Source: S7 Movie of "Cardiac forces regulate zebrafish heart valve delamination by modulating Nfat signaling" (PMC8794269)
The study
The authors image the hearts of living zebrafish embryos to learn how the superior atrioventricular valve takes shape, and test what the mechanical forces of heartbeat and blood flow do in it.

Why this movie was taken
It is the control for gata1 mutants, which lack red blood cells. It shows one gata1 control (a sibling of the mutants) at 80 hours postfertilization, heart beating. Green is Kaede in endocardial cells (Tg(fli1a:gal4ff;UAS:Kaede)); magenta is BODIPY TR Ceramide, a dye that counterstains blood plasma and cardiac jelly, and also pericardial fluid. Single panel, spinning disk microscope, 100 frames per second; the printed clock runs from 0 to 790 ms over 80 frames. By the paper's convention the ventricle is on or toward the left and the atrium on or toward the right; the atrioventricular canal joins them. A cyan arrowhead added by the authors is present in the last frame but not the first. Scale bar 20 µm.

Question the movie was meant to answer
At this stage, what form does the superior atrioventricular valve have, and how does it move relative to the canal wall during the heartbeat?

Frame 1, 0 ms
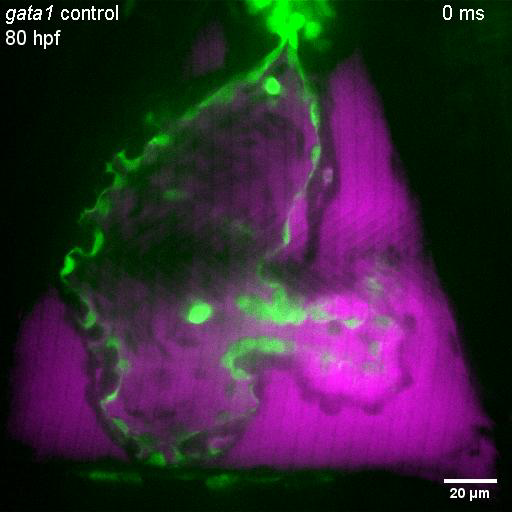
This is a two-chambered embryonic heart at 80 hpf. Atrial contraction pushes blood through the atrioventricular canal into the ventricle, which then ejects it through the outflow tract. Kaede marks the endocardium, the inner lining that folds and thickens into valve tissue at the canal. The myocardium is unlabelled and appears as a dark band between endocardium and the dye-filled pericardial fluid; cardiac jelly lies between the two layers, including a dye-positive wedge just above the canal on the superior side. As a gata1 sibling, this fish should have red cells, which exclude the plasma dye and probably account for the dark, streaky ventricular lumen. The movie will test whether the superior valve is a cushion fixed to the canal wall or a leaflet that moves against it.

The heart appears to be late in atrial contraction and ventricular filling: the atrium is small with a scalloped wall, the ventricle is broad, and a plasma-filled channel separates the superior and inferior valve tissue. The superior tissue is already a thick, elongated mass of endocardial cells with one end projecting into the ventricle, joined to the wall by a thinner, curved sheet of endocardium. That suggests a leaflet, but one frame cannot show whether it swings. Two rounded Kaede-positive cells inside the ventricle, one level with the canal and one just below the outflow neck, are probably circulating.

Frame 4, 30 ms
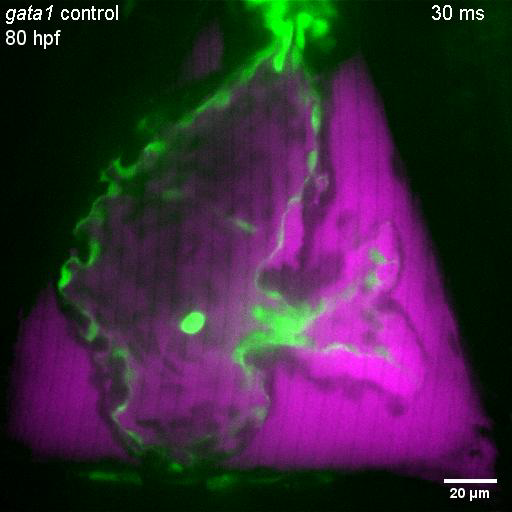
The canal closes as the heart passes from ventricular filling to the start of ventricular contraction. The plasma channel narrows within about 10 ms, and by 20–30 ms the superior and inferior endocardial masses are pressed together. The superior mass has moved down toward its partner and slightly back toward the atrium, while its ventricular tip stays separated from the wall by a notch. That favours a hinged leaflet, though canal wall narrowing may help close it. The inferior tissue stays wrapped around its own wall.

The atrium is relaxing: its lobes spread and its endocardium opens into a funnel. The dye-bright layer between this endocardium and the atrial wall is probably cardiac jelly. At 30 ms the outflow neck begins to part, and the Kaede-positive cell below it is drawn out into a long streak that enters the opening, so ejection has begun. Ventricular pressure has therefore probably risen enough to push the valve shut, though the chamber has hardly shrunk and its other rounded cell, level with the canal, barely moves.

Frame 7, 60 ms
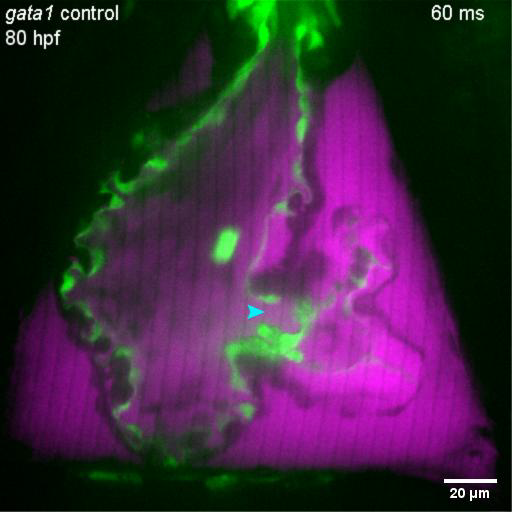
The ventricle is now in systole, and its pressure is holding the valve shut while blood leaves through the outflow tract. The rounded Kaede-positive cell accelerates toward the outflow tract, from roughly 6 to 15 µm per 10 ms, as the outflow neck opens and the canal-side ventricular wall moves inward; its elongation may be motion blur.

The superior valve peels off its own wall by 40 ms. The earlier notch deepens into a pocket open to the ventricle, about 8 µm across by 60 ms, which the authors' arrowhead marks. Its contents match the ventricular lumen at its mouth, not the brighter cardiac jelly, so blood probably fills it. The wall's endocardial cell shifts by less than 2 µm while the leaflet's free part lies against the inferior tissue, anchored only at its atrial end. This is strong evidence for a hinged leaflet backed by a sinus, not a fixed cushion, and ventricular blood in the pocket probably presses it closed.

The atrium keeps expanding, and no open plasma channel crosses the canal in this plane.

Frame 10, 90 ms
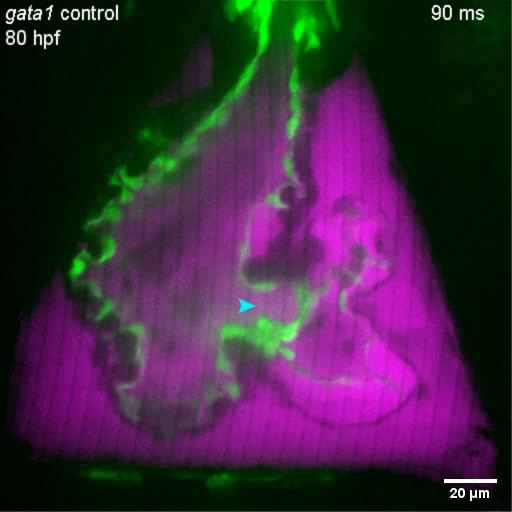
The ventricle is in full ejection against a closed valve. The free Kaede-positive cell covers roughly 25 µm between 60 and 70 ms, its fastest step so far, appearing as a faint streak still about 30 µm short of the outflow neck, and is gone by 80 ms. It was probably ejected, though it could have left the focal plane. The apex rises by about 10 µm, the outer wall moves inward, and the dark muscle ridges under the endocardium bulge further into the lumen, as expected of shortening myocardium.

The superior leaflet stays pressed against the inferior tissue while the pocket behind it remains open and becomes slightly wider and rounder. The canal shifts a few micrometres with the contracting ventricle, but leaflet and wall stay separated, so this is not just whole-canal motion. Ventricular pressure in the pocket probably keeps the leaflet seated.

No plasma channel reopens in this plane. The atrium bulges further outward and its endocardium spreads, consistent with filling from the veins rather than obvious backflow.

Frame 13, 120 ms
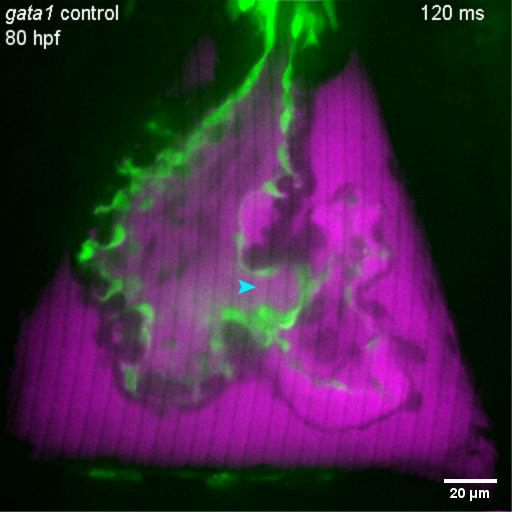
The ventricle is nearing the end of ejection, still shortening while its blood slows. The apex rises another 8–9 µm and the outer wall moves inward by a few micrometres. The lumen, previously streaked, now shows discrete dark ovals, especially by 110–120 ms. These are probably red cells excluding the plasma dye and moving slowly enough to be resolved. The outflow neck also narrows, consistent with falling flow and distending pressure.

The superior leaflet stays seated on the inferior tissue. Leaflet, opposing wall endocardium and inferior tissue all travel about 5 µm toward the outflow end, pulled along by the contracting ventricle, while the pocket keeps nearly the same width. The leaflet is therefore holding its closed position, not swinging, and ventricular pressure is probably still sufficient to seat it.

Dark patches spread through the atrial lumen beside the canal, and the lower endocardium moves outward, thinning the jelly beneath it. With no open channel in this plane, incoming venous red cells are the likelier source than backflow.

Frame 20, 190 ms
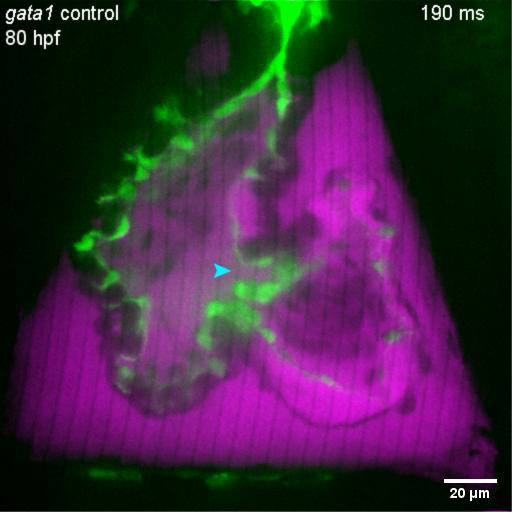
Ejection has ended and the ventricle is entering relaxation. The outflow neck narrows until its endocardial walls meet around 150 ms and stay together, while dark cell silhouettes remain in the ventricular lumen. The apex stops rising and drops slightly by 190 ms, when the canal-side wall shifts outward, suggesting that ventricular pressure is falling.

The superior leaflet begins to leave its closed position as the outlet shuts. Its pocket narrows from about 11 to 6 µm, mostly between 140 and 170 ms, because the free tip moves toward the wall endocardium. Between 180 and 190 ms the pocket hardly changes, but the leaflet body lifts off its partner: a slit begins to separate the ventricular ends of the superior and inferior tissues. No clear plasma channel crosses the canal yet. The hinge is probably starting its return swing, pushed from the atrial side as the pressure difference fades.

The atrium is filling strongly: its outer endocardium moves about 10–15 µm outward and dark, probably red-cell-rich blood collects against the valve.

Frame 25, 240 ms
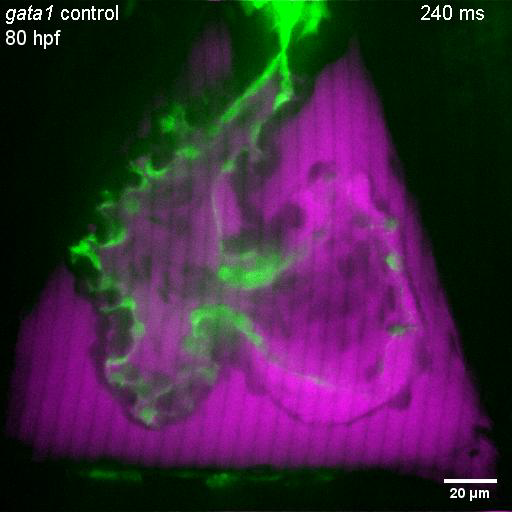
The valve opens as the ventricle relaxes. Between 190 and 210 ms the superior leaflet completes its return swing: its free end separates from the inferior tissue and folds up against the wall endocardium, reducing the pocket to a thin seam, and the authors' arrowhead disappears. A plasma channel crosses the canal and widens more slowly to roughly 8 µm by 240 ms. The whole canal also shifts about 6 µm toward the ventricle, but the closing pocket shows that the leaflet rotates relative to its wall.

The atrial outer endocardium is still moving outward, so strong atrial contraction is not evident. Probably, falling ventricular pressure lets the filled atrium push the leaflet open, an early, passive filling phase. The ventricular apex descends about 4 µm while the outflow neck stays closed, so the ventricle now has an open inlet and a closed outlet. The dark atrial blood breaks into streaks reaching the canal, and dark silhouettes appear at its ventricular mouth, probably red cells beginning to enter.

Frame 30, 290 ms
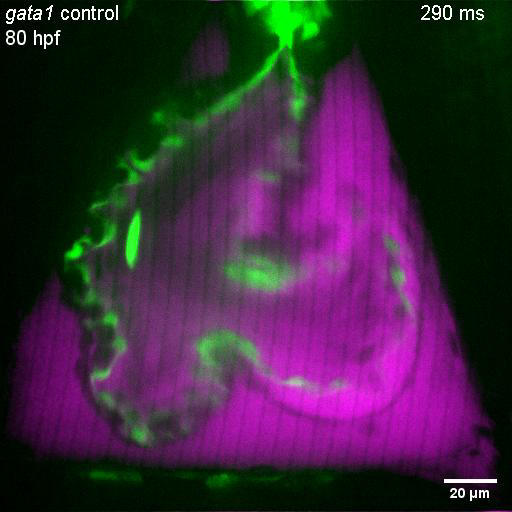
The heart pauses after its early filling, then atrial contraction abruptly fills the ventricle. From 240 to 270 ms leaflet, walls and canal hardly move, so passive inflow has nearly stalled. The atrial roof begins to move inward at 280 ms and has dropped further by 290 ms, when the lower endocardial cells look thicker, as expected if the wall is shortening.

Most of the ventricular response comes in the last 10 ms. The plasma channel roughly doubles, to about 15 µm, mainly as the inferior tissue moves away. The outflow-side wall shifts about 15 µm toward the atrium and the apex descends about 7 µm, while the outflow neck still looks closed. Blood cell silhouettes smear out, and a new Kaede-positive cell streaks about 20 µm along the outer wall; probably it is circulating, blurred by fast inflow.

The superior leaflet moves a few micrometres atrially with its wall, with no pocket visible behind it, so inflow probably holds it folded back.

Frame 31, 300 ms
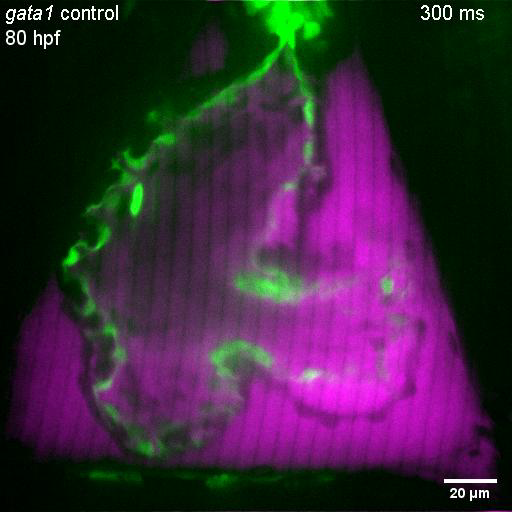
Atrial contraction is now at full strength and still filling the ventricle, though the ventricle stretches less abruptly than in the previous step. The atrial roof drops and the outer endocardium moves roughly 10 µm inward, while the atrial muscle wall turns from smooth to scalloped, as expected of shortening myocardium. The jelly beneath the lower endocardium thickens as this lining is drawn inward.

The outflow-side ventricular wall moves only about 5 µm further and the apex about 4 µm, with the outflow neck still pinched. The Kaede-positive cell travels about 15 µm along the outer wall toward the outflow end; its shorter streak probably means it is slowing.

The superior leaflet and inferior tissue shift together about 5–6 µm toward the atrium, leaving the channel near 15 µm wide. This is whole-canal motion, probably from the shortening atrium and swelling ventricle. A thin endocardial sheet now visibly links leaflet to wall, still without an open pocket, so inflow probably keeps the leaflet folded back.

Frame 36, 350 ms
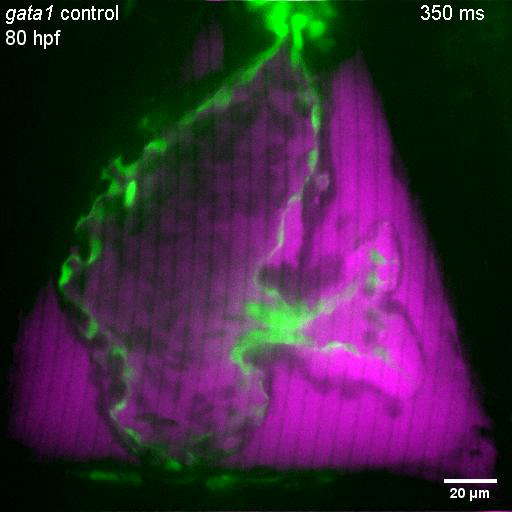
The canal closes again as atrial contraction ends and the ventricle approaches systole, in the same order as in the first beat. Closure starts while the atrium is still squeezed: the plasma channel shrinks from about 15 to 8 µm by 320 ms and to a slit at 330 ms, and the superior and inferior tissues meet by 340 ms. Only from about 330 ms do the atrial lobes clearly bulge outward again, the sign of relaxation.

The superior canal wall itself moves inward about 9 µm, and the inferior tissue moves toward it. Contraction of canal muscle therefore probably does much of the closing. The superior leaflet travels somewhat further than its wall, reopening a notch between its free tip and the wall endocardium, but no wide pocket yet.

Ventricular inflow has nearly stopped: the Kaede-positive cell slows and dark blood cell silhouettes sharpen. At 350 ms the outflow neck starts to part, probably from rising ventricular pressure. This stage matches clock 30 ms, giving a beat of roughly 320–330 ms.

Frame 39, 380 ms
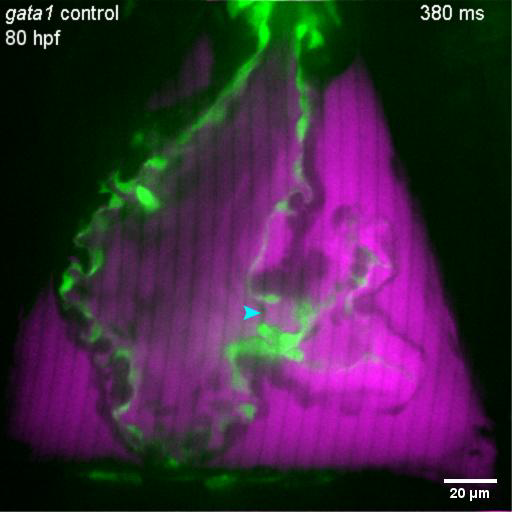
The ventricle enters systole again, and its rising pressure probably drives the superior leaflet off its wall for a second time. By 360 ms the notch has become a pocket, and by 370–380 ms it is about 7–8 µm wide, marked again by the arrowhead. Over the interval the leaflet's free tip moves about 8 µm, while the opposing wall endocardium moves only about 2 µm. The two stay joined at the atrial end, where a Kaede-positive bridge forms the base of the U-shaped pocket. This repeat of the first beat, about 325 ms later, strengthens the case for a hinged leaflet with a blood-filled sinus.

Ejection is starting: the outflow neck widens from about 4 to 13 µm, the canal-side ventricular wall moves inward about 5 µm, and blood cell silhouettes smear into streaks. The elongated Kaede-positive cell leaves the outer wall, speeding up but not yet heading for the outflow.

The atrium relaxes and its endocardium spreads, with no channel across the closed canal in this plane.

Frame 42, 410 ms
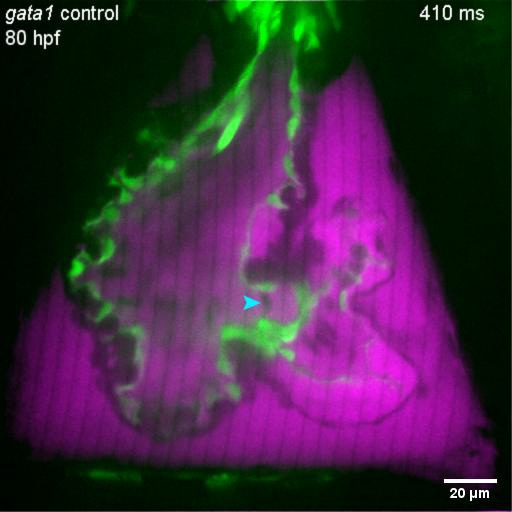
The ventricle is in accelerating ejection against a closed valve. The Kaede-positive cell from the outer wall now turns toward the outflow tract, covering roughly 8, 13 and then 22 µm per 10 ms; its stretching along the path is probably mostly motion blur. The outflow neck stays open, the apex rises about 10 µm, mostly after 390 ms, and the outer wall moves about 5 µm inward as its dark muscle ridges thicken into the lumen.

The superior leaflet remains seated on the inferior tissue. The canal wall endocardium travels about 5 µm with the shortening ventricle, but the leaflet tip only about 2 µm, so the pocket widens by a few micrometres and rounds out around its Kaede-positive base. Ventricular blood probably distends this sinus, pressing the thin leaflet shut, as in the first beat.

The lower atrial endocardium moves about 9 µm outward, and dark patches, probably venous red cells, appear in the atrial lumen. No channel crosses the canal in this plane, so obvious backflow is not supported.

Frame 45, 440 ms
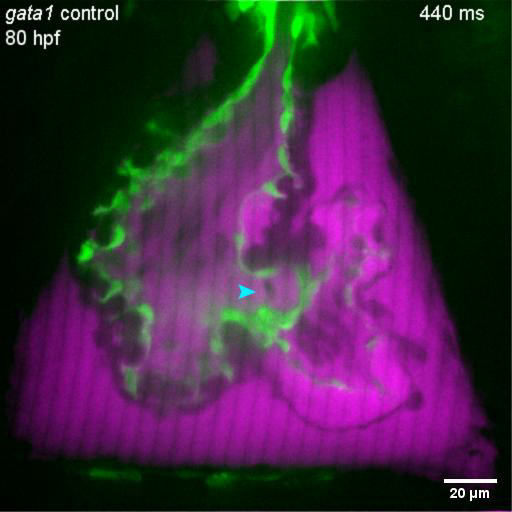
The ventricle passes through peak ejection toward its end, still shortening while outflow begins to slow. The apex rises about 11 µm, the outer wall moves inward by about 4 µm, and the muscle ridges stay bulged into the lumen. The Kaede-positive cell heading for the outflow tract is gone by 420 ms, probably ejected, though it could have left the focal plane. By 430–440 ms the outflow neck narrows, and dark silhouettes, probably red cells, begin to resolve in the lumen. This matches the first beat about 330 ms earlier.

The superior leaflet stays seated on the inferior tissue. Leaflet and wall endocardium travel together by about 4–5 µm toward the outflow end, so the pocket keeps its width. A small dark oval, probably a red cell, lingers inside the pocket's mouth; if so, it supports a blood-filled sinus with slow flow.

The atrium keeps filling as dark, probably red-cell-rich blood spreads against the closed valve.

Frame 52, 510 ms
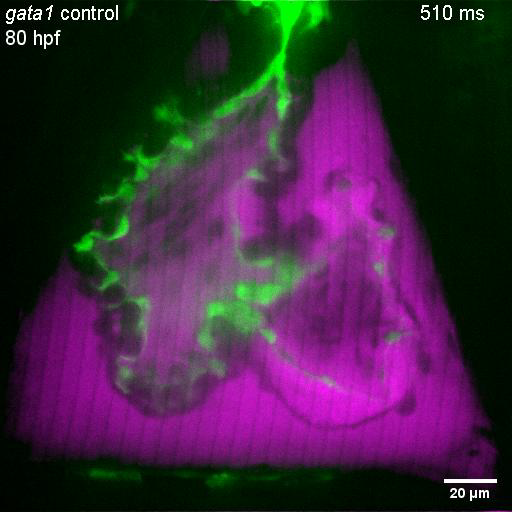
The ventricle finishes ejecting and starts to relax, releasing the valve. The outflow neck, about 8 µm wide at 440 ms, narrows until its endocardial walls meet by 470 ms. Red-cell-like silhouettes stay sharp in the lumen until 500 ms, so blood has slowed. By 510 ms they smear and the apex sits about 3 µm lower, consistent with relaxation stirring the trapped blood.

The superior leaflet starts its second return swing as the outlet shuts. Its pocket loses almost half its width, mostly between 460 and 490 ms, as the free tip approaches the wall endocardium, then holds nearly steady while leaflet and wall shift together. The probable red cell in the pocket is gone by 480 ms, perhaps squeezed out or out of focus. By 510 ms the leaflet body is lifting off and a slit separates the ventricular ends of leaflet and inferior tissue, but no plasma channel crosses the canal. This repeats clock 190 ms, about 320 ms later.

The atrium's outer endocardium moves about 10 µm outward and dark blood packs against the valve. As ventricular pressure falls, this filled atrium probably begins pushing the leaflet open.

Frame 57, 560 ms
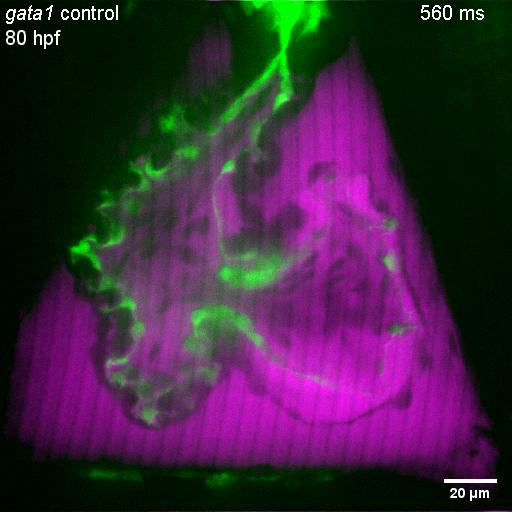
The valve opens for the second time as the ventricle relaxes, and then the heart settles into its pause. The superior leaflet leaves the inferior tissue by 520 ms and folds toward its wall endocardium, leaving only a thin seam of the pocket by about 540 ms. A plasma channel opens to roughly 6–7 µm by 540 ms and then hardly widens. The canal and neighbouring ventricular wall also shift about 7–10 µm toward the ventricular lumen, but the shrinking pocket separates leaflet rotation from this bulk motion.

The apex descends about 4–5 µm while the outflow neck stays pinched, as expected of a relaxing ventricle with its outlet closed. The outer atrial endocardium still edges outward in places, so atrial contraction is unlikely to be opening the valve; the pressure of the full atrium probably does. Dark atrial blood breaks into streaks, and elongated silhouettes, probably red cells, reach the canal's ventricular side. Ventricular silhouettes sharpen toward 560 ms, suggesting that passive filling is slowing, as around clock 240 ms.

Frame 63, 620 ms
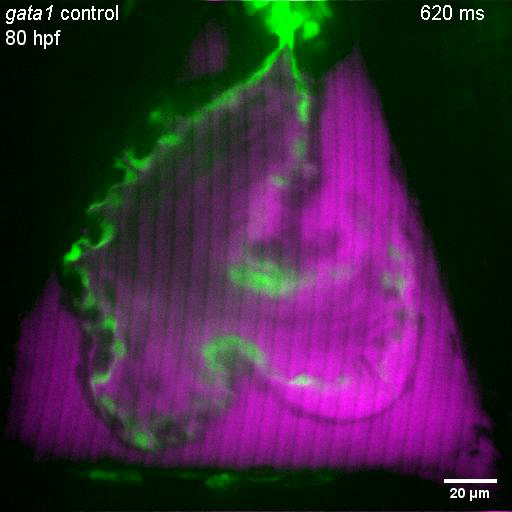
The heart holds its pause, then atrial contraction abruptly fills the ventricle for the second time. Leaflet, canal and ventricular walls barely move through 590 ms, so passive inflow has nearly stalled. The atrial roof starts moving inward by about 600 ms and the outer endocardium follows at 610 ms, roughly 320 ms after the first beat's equivalent.

Most ventricular stretch comes between 610 and 620 ms. The outflow-side wall swings nearly 20 µm toward the atrium, the apex descends about 8 µm and the outer wall bulges, while the outflow neck stays pinched. The plasma channel doubles from about 7 to 15 µm, mainly because the inferior tissue moves away. Blood cell silhouettes smear out; the atrial lumen brightens as the ventricular lumen darkens, probably because red cells have crossed.

The superior leaflet shifts only about 4–5 µm atrially with its wall, and no pocket opens. Inflow probably holds it folded back, so this widening is wall displacement, not further leaflet rotation.

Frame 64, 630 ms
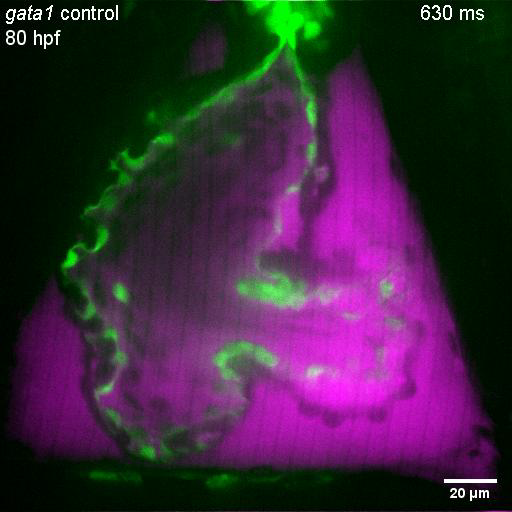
Atrial contraction reaches full strength and keeps filling the ventricle, but the ventricle stretches more slowly than in the previous step. The atrial muscle wall turns from smooth to scalloped, as expected of shortening myocardium, and the outer endocardium moves roughly 6–7 µm inward. The ventricular outflow-side wall shifts only about 3–5 µm further and the apex descends about 5 µm. The outflow-side endocardium, smeared at 620 ms, is now sharp, which supports slower wall motion, and the outflow neck stays pinched.

A Kaede-positive cell appears beside the outer ventricular wall. It was not visible at 620 ms, so it was probably carried in by the inflow, or else moved into the focal plane.

The superior leaflet and inferior tissue shift together about 5–6 µm, mostly along the same path, leaving the channel near 13–15 µm wide. The thin endocardial sheet again joins leaflet to canal wall with no open pocket, so inflow probably still holds the leaflet back. This repeats clock 300 ms, about 330 ms later.

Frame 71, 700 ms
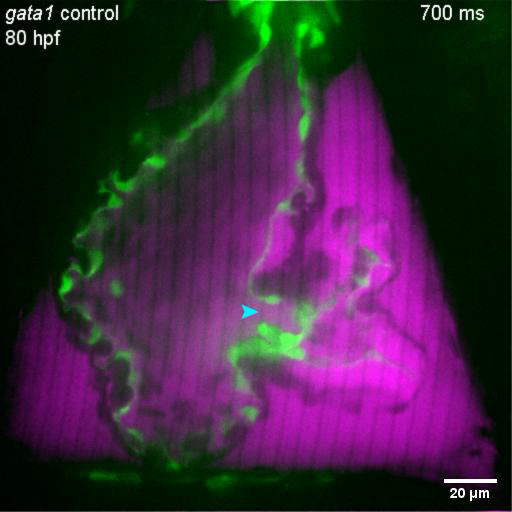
The canal closes for the third time as atrial contraction gives way to ventricular systole, and the superior leaflet again swings away from its wall. The plasma channel narrows from about 14 to 9 to 5 µm by 650 ms, while the atrial wall is still scalloped, and the valve tissues meet soon after 660 ms. The superior canal wall moves inward and its dark muscle band thickens, supporting the idea that canal muscle contraction helps close the valve.

A notch behind the leaflet tip then deepens into a pocket, already open at 690 ms and roughly 7–8 µm wide by 700 ms. After 680 ms the tip moves about 5–6 µm, its wall endocardium only about 2 µm, with a Kaede-positive bridge still joining them at the atrial end. Ventricular pressure probably drives this: the outflow neck parts by 680 ms and reaches about 14 µm. A Kaede-positive cell some 20 µm inside the ventricle edges toward the neck at 680 ms and is gone by 690 ms, ejected or out of the focal plane. The cell beside the outer wall barely moves.

The atrium relaxes into a funnel. The pocket reaches the same stage of opening at about 40, 365 and 690 ms, giving a beat of about 325 ms.

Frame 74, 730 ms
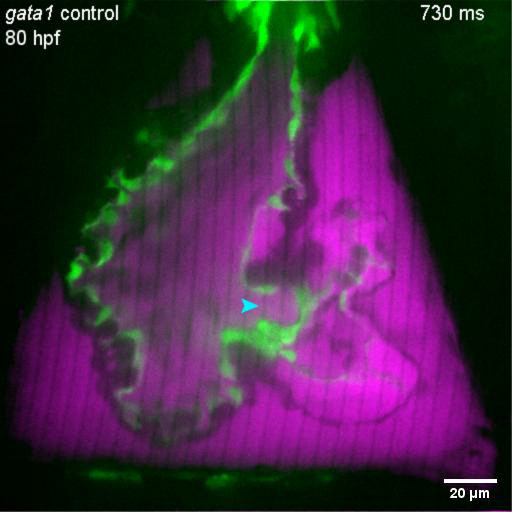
The ventricle is in accelerating ejection against a closed valve for the third time. The apex rises about 9 µm, mostly after 710 ms, while the outer wall moves inward by about 3 µm and the outflow neck stays open. The Kaede-positive cell beside the outer wall turns toward the outflow, covering roughly 6 and then 10 µm per 10 ms. By 730 ms it can no longer be identified, either because motion has blurred it or because it has left the focal plane.

The superior leaflet stays seated on the inferior tissue. The wall endocardium travels about 5 µm with the shortening ventricle and the leaflet tip lags, so their pocket widens by another 2–3 µm and rounds into a clear U above its Kaede-positive base. Ventricular blood probably distends this sinus and presses the leaflet shut.

The atrium keeps filling: its lower wall moves about 6 µm outward and its scallops smooth out. Dark patches, probably venous red cells, appear in its lumen. No channel crosses the canal in this plane.

